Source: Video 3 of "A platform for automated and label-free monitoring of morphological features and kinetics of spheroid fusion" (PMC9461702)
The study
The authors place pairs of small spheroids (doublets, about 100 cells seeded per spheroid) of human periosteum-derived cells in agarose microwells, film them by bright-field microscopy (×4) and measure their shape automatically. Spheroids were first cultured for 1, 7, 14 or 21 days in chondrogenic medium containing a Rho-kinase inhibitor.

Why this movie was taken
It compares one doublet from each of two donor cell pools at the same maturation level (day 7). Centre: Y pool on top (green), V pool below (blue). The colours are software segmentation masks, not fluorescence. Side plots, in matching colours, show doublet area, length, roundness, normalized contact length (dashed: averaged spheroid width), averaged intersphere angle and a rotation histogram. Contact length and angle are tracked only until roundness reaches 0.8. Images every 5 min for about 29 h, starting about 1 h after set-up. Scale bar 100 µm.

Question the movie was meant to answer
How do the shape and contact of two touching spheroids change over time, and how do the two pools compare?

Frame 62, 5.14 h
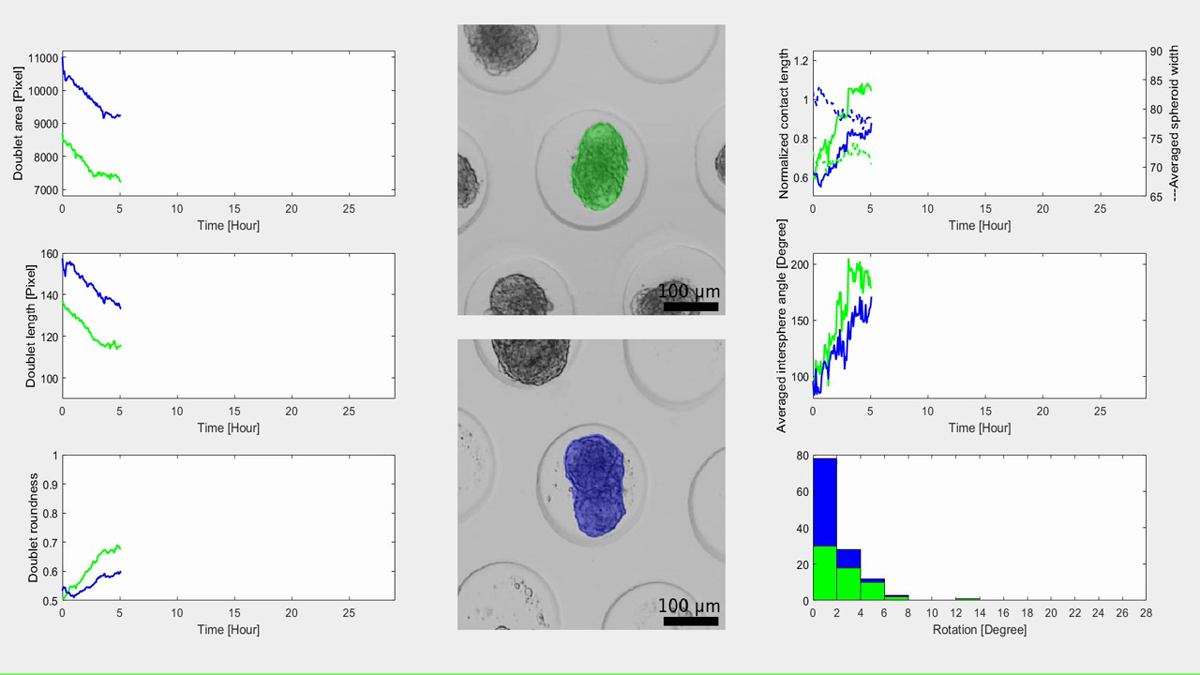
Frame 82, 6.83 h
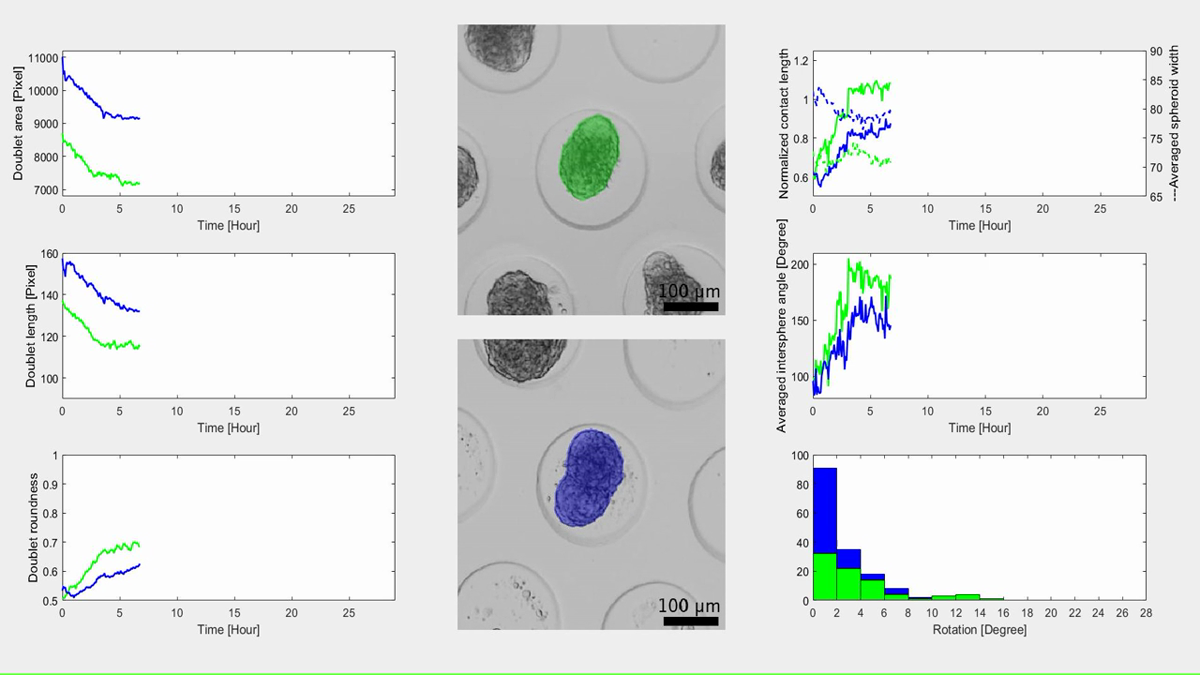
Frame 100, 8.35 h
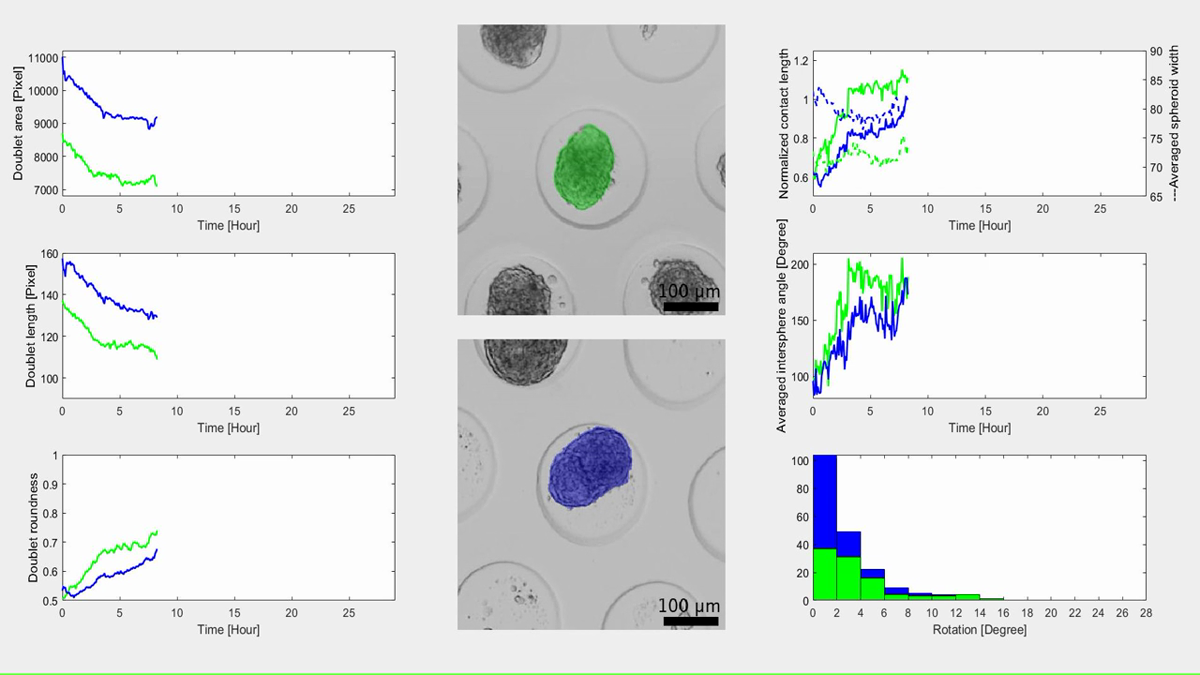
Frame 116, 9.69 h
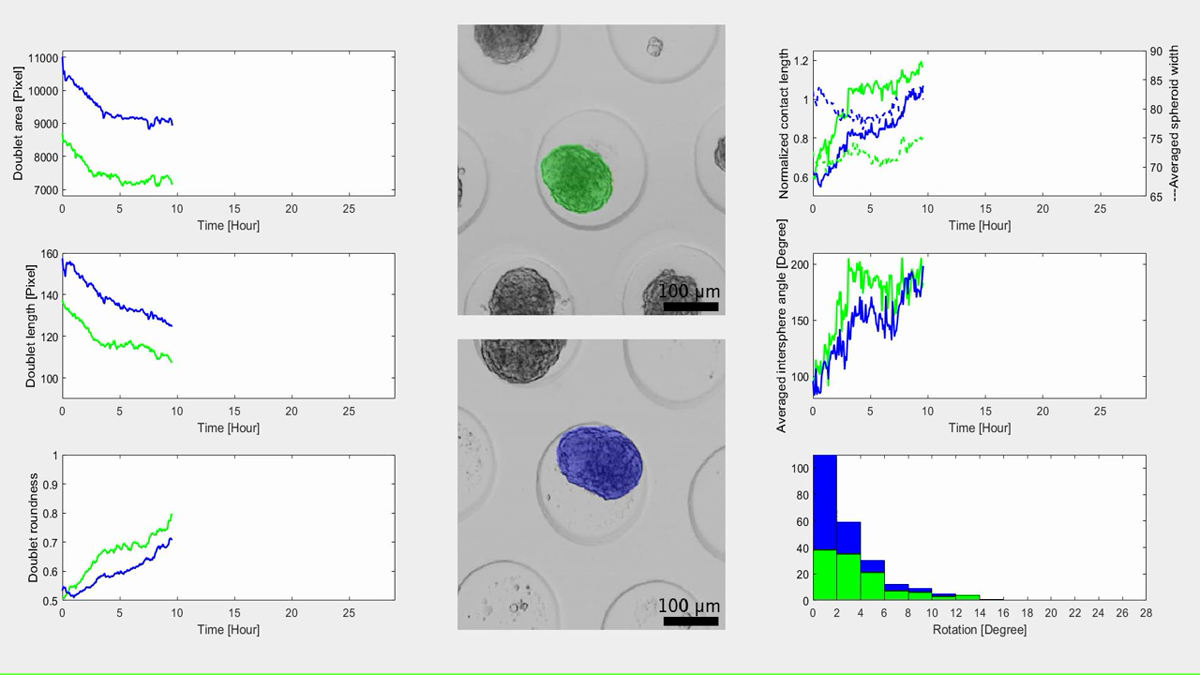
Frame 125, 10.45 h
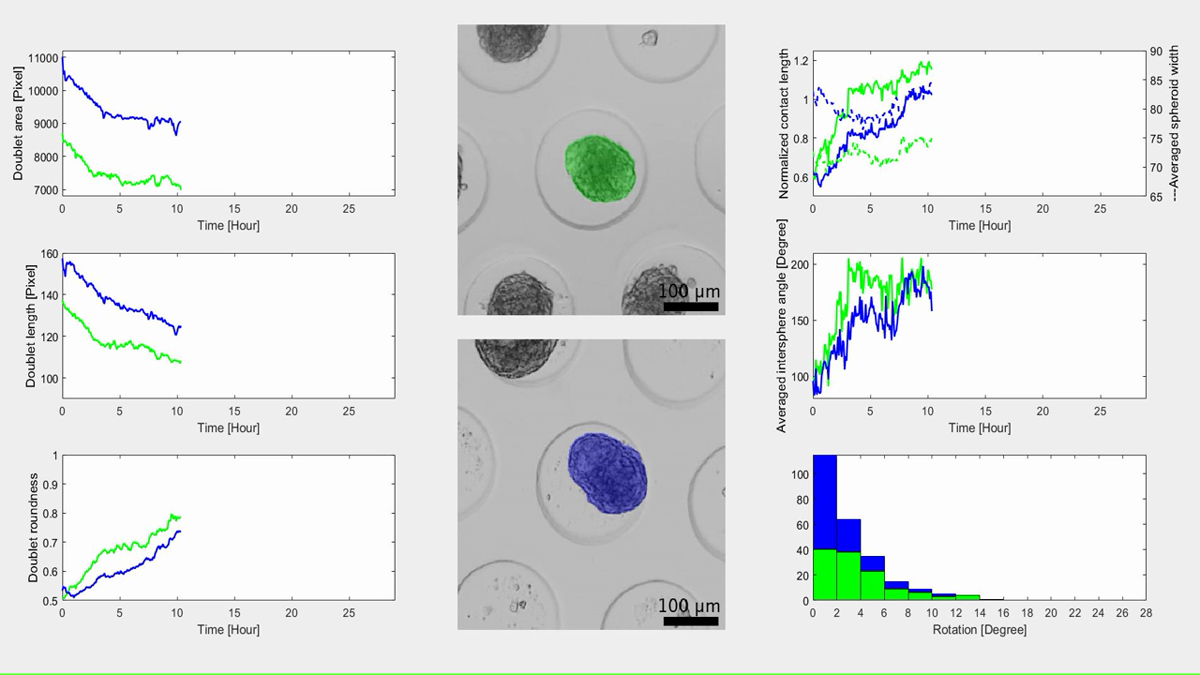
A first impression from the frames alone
Rounding without the expected loss of projected area suggests early compaction followed by apparent swelling or flattening. Seen: After about 5 h, V rounds from about 0.60 to 0.91 while its area goes from about 9,200 to 9,500 pixels. Y rounds from about 0.68 to 0.99 with area near 7,300 throughout. Established geometry: an elongated axially symmetric body rounding at constant volume should lose roughly 12-13% of side-view area. Inference: If axial symmetry held, and roundness is taken as the axis ratio, the plateau would mean roughly 20-30% more volume over 24 h, after an apparent loss in the first 5 h. Alternatives are flattening toward the viewing plane, progressive tilt, matrix or water uptake, proliferation, or inclusion of loose cells. The same trend in both pools makes a single mask error less likely.

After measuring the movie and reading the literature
Fusing cell clumps round up without shrinking further
After about five hours, two merging pairs of cell clumps kept getting rounder while their outline area stayed the same, a plateau the source paper already plots and attributes to growth or matrix offsetting the shrinkage of fusion; height was never measured, so a true gain in volume is not shown.

When two cell clumps fuse, an elongated pair becomes a ball. If its volume stays constant and it is symmetric about its long axis, its outline should shrink. In this movie it did not, in 2 of 2 doublets. From about 5 h to 25-29 h, the Y doublet's axis ratio rose from 0.65 to 0.94 and V's from 0.56 to 0.91, while area changed by +2% in each; geometry predicts losses of 12% and 15%. An independent segmentation and the removal of protruding cells give the same answer, and there is no scale drift in Y's well.

Whether volume rose is untested, because no side view exists. Treating the outline as a body of revolution gives +24% and +28%, as the first reader estimated, but several measurements go against taking this literally. The index had fallen 14-17% in the first 5 h, so the end value is only 3-10% above the start. It gives 18-19% at 20-25 h, and V only 14% shortly before the last window. It also jumps by 11-13% within an hour, in V as the doublet swings round in its well (frames 92-104), faster than real growth is likely to be. Day-7 doublets rotate most in Supplementary Figure S5, so orientation could mimic an effect of age.

Some evidence favours a modest real gain. Integrated optical density rose 12% in both, while it fell 4% in a day-21 doublet whose index did not rise. But this proxy failed early in the day-1 doublet and neighbours disagreed. The day-21 doublet followed the constant-volume rule well (area x0.90, predicted x0.91), so the method can return no gain. Video 1 is the same Y doublet, not a replicate.

The paper already reports the plateau. Figure 5 shows it as averages of 20-35 doublets per condition while roundness rises in Figure 6, and the Discussion says proliferation and/or matrix deposition plausibly counteracts the area loss. My eye-reading of the curves implies roughly 10-13% more volume at day 7. Related microspheroids had stable DNA for two weeks despite high EdU labelling, which makes more cells a doubtful sole cause; matrix or water is possible but untested.

The finding is real, plotted and explained in the source paper. Only the comparison with constant-volume geometry is added here, in two doublets. A confocal volume series or side view would separate growth from orientation.

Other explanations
1. Purely geometric (triaxial shape, tilt, rolling or flattening; no volume gain), about 30%. For: hour-scale jumps with reorientation; return to starting index; day-7 doublets rotate most; a 33 degree tilt of Y at 5 h would account for its short outline (91 against 108 px; my arithmetic). Against: rise of integrated optical density; short-term area and axis ratio are almost uncorrelated (r ~0.1), which does not decide. Missing test: side view. 
2. Full 24-28% real volume gain, about 10%. For: EdU labelling is high early. Against: population estimate ~10%, stable DNA, stepwise index, dependence on window. 
3. Mask, focus, scale or loose cells as main cause, about 5%. For: loose cells near edges; sharpness falls ~15% in Y and ~6% in V. Against: independent threshold, protrusion removal and well radius.

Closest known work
PMC9461702 (source; opened: passages, Figures 3-7, supplement): nearest. Same plateau, same conditions, same growth/matrix explanation; it does not compute the area loss expected from rounding. 
PMC6974953 (opened by passages): same cell type in chondrogenic microspheroids; stable DNA over two weeks, high EdU early, projected area over time; mainly single microspheroids over weeks. 
PMC7387529 (opened by passages): 3-day-old spheroids shrink during fusion and depart from the liquid-drop model; other cells, shrinkage rather than plateau. 
Left as new: only the comparison with constant-volume geometry, in 2 doublets.

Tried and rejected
Mask error: independent threshold and removal of protrusions leave the ratios unchanged. Scale drift: no trend in Y well radius. Integrated optical density as volume: agrees in direction late in 4 of 4 doublets (x1.12, x1.12, x1.09, x0.96) but fails at the start of the day-1 doublet, and of two neighbours one darkened and one did not, so it is supportive only. The third neighbour window, above V, held no usable tissue. Area against axis-ratio fluctuations as a tilt test: r ~0.1, undecided. Video 1 as a replicate: rejected, same doublet. Literature searches gave no closer paper.

